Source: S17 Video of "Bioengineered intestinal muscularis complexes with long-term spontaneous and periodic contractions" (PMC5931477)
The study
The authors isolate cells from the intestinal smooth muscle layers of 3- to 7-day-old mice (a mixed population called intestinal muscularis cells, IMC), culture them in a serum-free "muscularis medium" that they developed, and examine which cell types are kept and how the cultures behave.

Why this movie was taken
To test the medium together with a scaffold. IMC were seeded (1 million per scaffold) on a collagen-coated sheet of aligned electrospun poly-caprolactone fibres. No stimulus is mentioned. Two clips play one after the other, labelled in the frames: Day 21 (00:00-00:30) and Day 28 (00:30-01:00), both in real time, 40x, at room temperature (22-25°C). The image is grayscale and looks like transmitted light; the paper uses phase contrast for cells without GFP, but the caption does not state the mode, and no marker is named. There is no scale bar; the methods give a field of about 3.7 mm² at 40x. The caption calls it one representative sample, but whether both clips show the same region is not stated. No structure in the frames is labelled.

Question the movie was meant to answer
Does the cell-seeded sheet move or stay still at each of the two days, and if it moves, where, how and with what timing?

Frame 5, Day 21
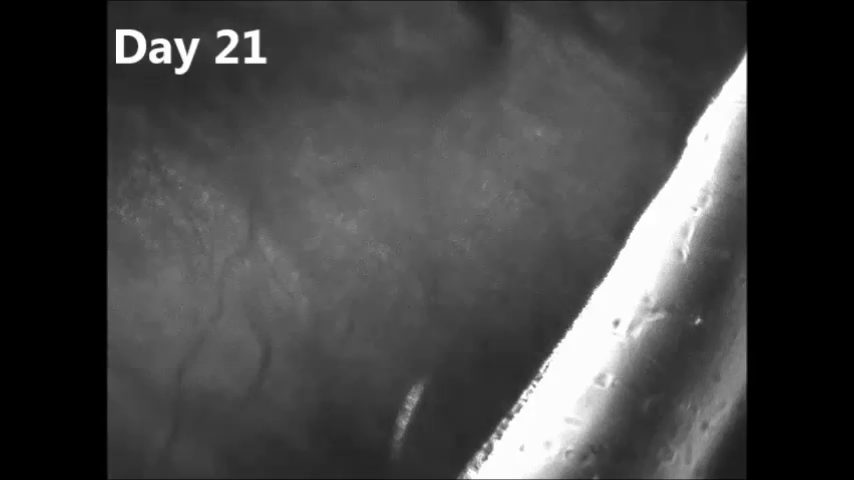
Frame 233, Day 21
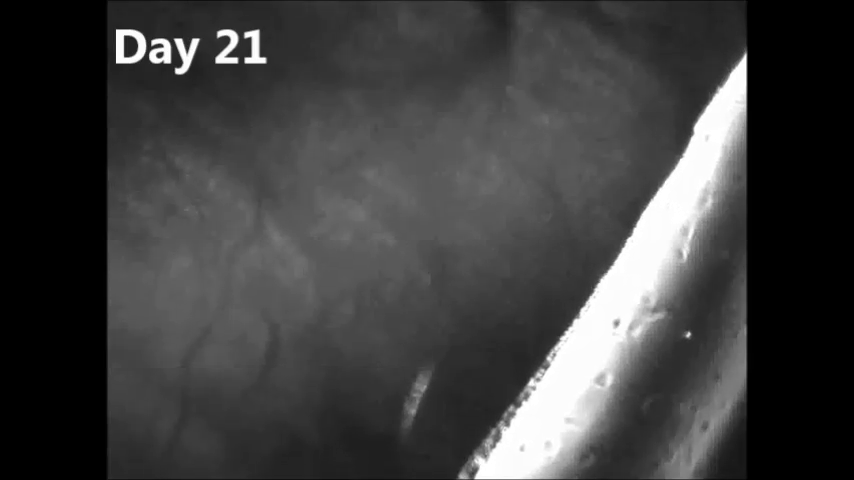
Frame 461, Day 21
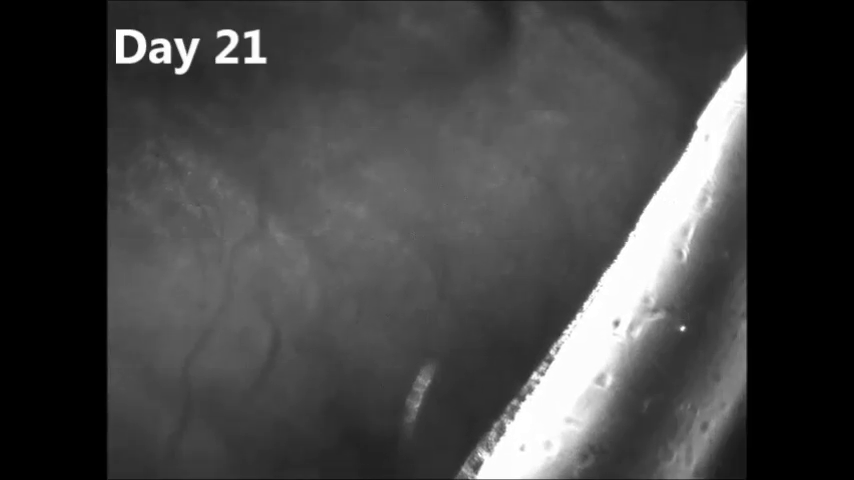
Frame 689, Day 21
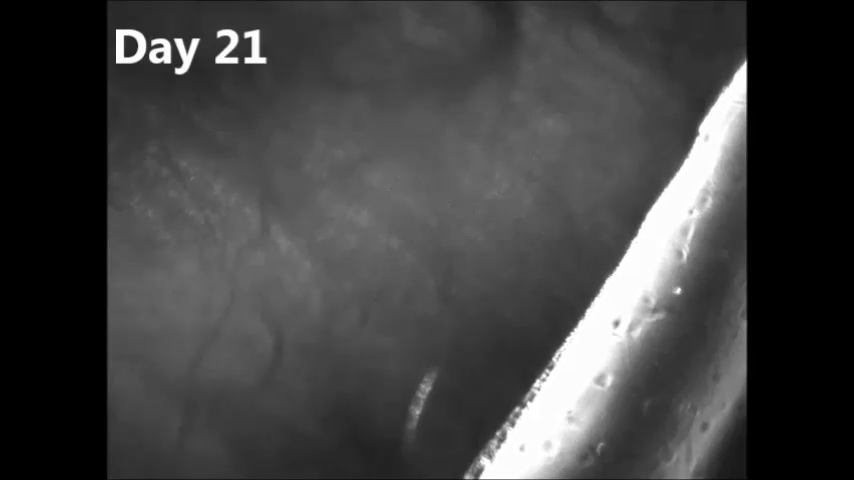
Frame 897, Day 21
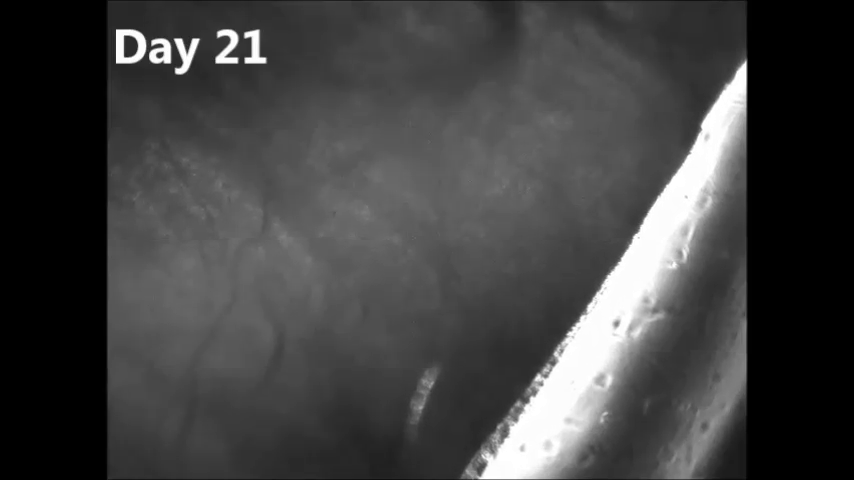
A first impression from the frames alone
Besides reversing with each beat, the loose particle is carried steadily along and toward the sheet, as if the beating culture pumps medium one way. Seen: the particle moves opposite to the sheet at each turn and several times farther, while attached bodies a short distance away stay fixed. Across the clip its turning points also migrate up the border and closer to the sheet, and it never returns to its starting place. The net shift is very roughly 200 µm in 30 s if the frame is the full stated field; this is read from sparse frames, so the beat phase adds error. Established: a boundary oscillating in viscous fluid makes mostly reversible flow, so net transport needs an asymmetric stroke, a bending edge, inertia or a background current. Inference: the rim tilts or curls once per beat, so its outward and return strokes could differ, and fluid squeezed from under the sheet would run opposite to it. A scaffold that moves its own medium would be a simple readout of useful pumping. Convection, evaporation flow or settling could supply the drift without any pumping.

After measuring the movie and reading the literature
Drifting speck by beating gut-muscle sheet: pumping unproven
A loose speck beside one beating sheet of gut muscle does end up about 0.2 mm from where it began, but it made no headway along the border in the first four beats and then moved with one large jump and a shift of the whole sheet, so this single clip does not show that the sheet pumps its medium.

The pumping claim needs a beat-blocked sheet, a cell-free scaffold, tracers at several depths and a second sheet. None exists in these movies, so the cause of any net flow is untested. What follows rests on one clip, about ten beats and four specks.

The first reader saw a loose speck beside a beating sheet of intestinal muscle cells on Day 21 and thought the culture might pump medium one way. Tracked in every kept frame, the speck reverses with each beat, moves several times farther than the sheet edge, and at the same beat phase ends 56 px (~195 µm, scale inferred) from where it began. Attached bodies stay put. The displacement is real.

The steady carriage along the border is not. The first four outward turns show no net advance. Then, within one stronger beat at 12.8-14 s, the speck jumps 26 px, advances further over the next beats and levels off. Three other specks, which the reader did not mention, swing too and also shift at that beat. This is moving fluid, not one odd speck.

The sheet also changes its resting place: its edge by about 7 px and its interior by about 12 px, much of it at 13-20 s. Fluid that follows its boundary reversibly must shift too, and the edge alone explains 86% of the speck's motion in y. The authors' trace falls over the same seconds (Fig 6A).

Several measurements go against a purely reversible account. A sheet model trained on the early beats misses 21-44 px of the later shift. After allowing for the edge, an upward drift remains in three of three border specks. Shared pumping would give that; so would one unreturned jump, or motion of the sheet that the clip does not show. Whether drift scales with beat size cannot be judged from nine beats.

The approach toward the sheet is the steadiest part, about 1 px/s. Two of the three other specks do not share it; one shares about half. In another movie (S11), beside a muscle strip nearly stilled by niflumic acid, three specks drift at about 4-11 px/s, so background current can exceed this creep, though that current may be left from adding drug.

Reversible flow beside a reciprocating wall, and net flow when the cycle is not reciprocal, are established. I found no report of medium movement beside such a sheet. I put about 65% on no sustained pumping and 15% on sustained pumping. That occasional odd beats displace medium for good is not excluded, but rests on one event.

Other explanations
Estimates overlap because contributions can add.
1. Sustained one-way pumping by an asymmetric stroke, ~15%. For: the shared residual upward drift in 3 of 3 border specks. Against: no advance along the border in the first four turns; last two outward turns (255, 258) show a stop. Retraction (1.07-1.60 s) and extension (1.20-1.47 s) last about the same, but equal times do not exclude path asymmetry.
2. Episodic transport by one stronger beat, ~35% as a contributor. For: 4 of 4 specks shift between 11.47 and 14.0 s while edge and patch return within ~1 px. The edge change of +0.8 px could account for only ~4-7 of A's 26 px. Against: 1 event of ~10 beats; other beats with equal or larger swing (45-53 px) gave -0.2 to 15 px; the sheet's depth and out-of-field shape are unseen.
3. Ambient current, convection or settling supplies all drift, ~15%. For: S11 after drug. Against: the upward shift is stepwise and shared. The S11 current may be left from adding drug, the field there is not the same as before, and motion there is mixed (1 of 5 moving tracks and a diffuse shadow went the other way).
4. Stage drift, splice or phase error, <3%: attached bodies fixed, track continuous, phase-matched shift persists.
5. Self-propelled or tethered speck, <3%: B and D move with A at r=0.97.

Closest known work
Nearest opened: PMC4496066 (passages): at low Reynolds number reciprocal wall motion gives no net displacement, a non-reciprocal cycle does. Same: the physical test. Differs: model and simulated stomach. Left as new: only a description of specks beside one cultured beating sheet.
PMC3991651 (passages): pendular contractions of rat duodenum augment dispersion near the wall. Same: gut muscle moving fluid. Differs: dye in intact gut.
PMC6242982 (passages): tracking separates pulsatile from net flow driven by arterial walls. Same: method. Differs: >20,000 particles, brain vessels.
PMC6131399 (keyword passages): contracting intestinal muscle cultures on PCL scaffolds; no hit on movement of medium. PMC4259486 (keyword search, no match).
Abstracts only: PMC6161502, PMC10676362, PMC8842681: cilia, undulating carpet and valveless pumps.
My searches found no paper on medium movement beside a beating intestinal muscle sheet.

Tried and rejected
Steady carriage along the border: rejected by the turning points and cycle means, not by the early regression (CI too wide). Drift proportional to swing: no correlation, but n=9 cannot exclude it. Sheet shift as the full explanation: rejected (21-44 px left over; residual drift in 3 of 3 border specks). Creep wholly private to A: rejected, C shares about half. Stage drift: rejected. S11 tracking after drug first gave zero tracks (threshold too high); a lower threshold and kymographs showed the streaks. B, C and D are visible in only about half the frames, so their fits are weak and phase-biased. Two upper sheet patches gave plateaus in phase correlation; only the lower-left patch and the edge were used. Sheet depth and tilt could not be measured.

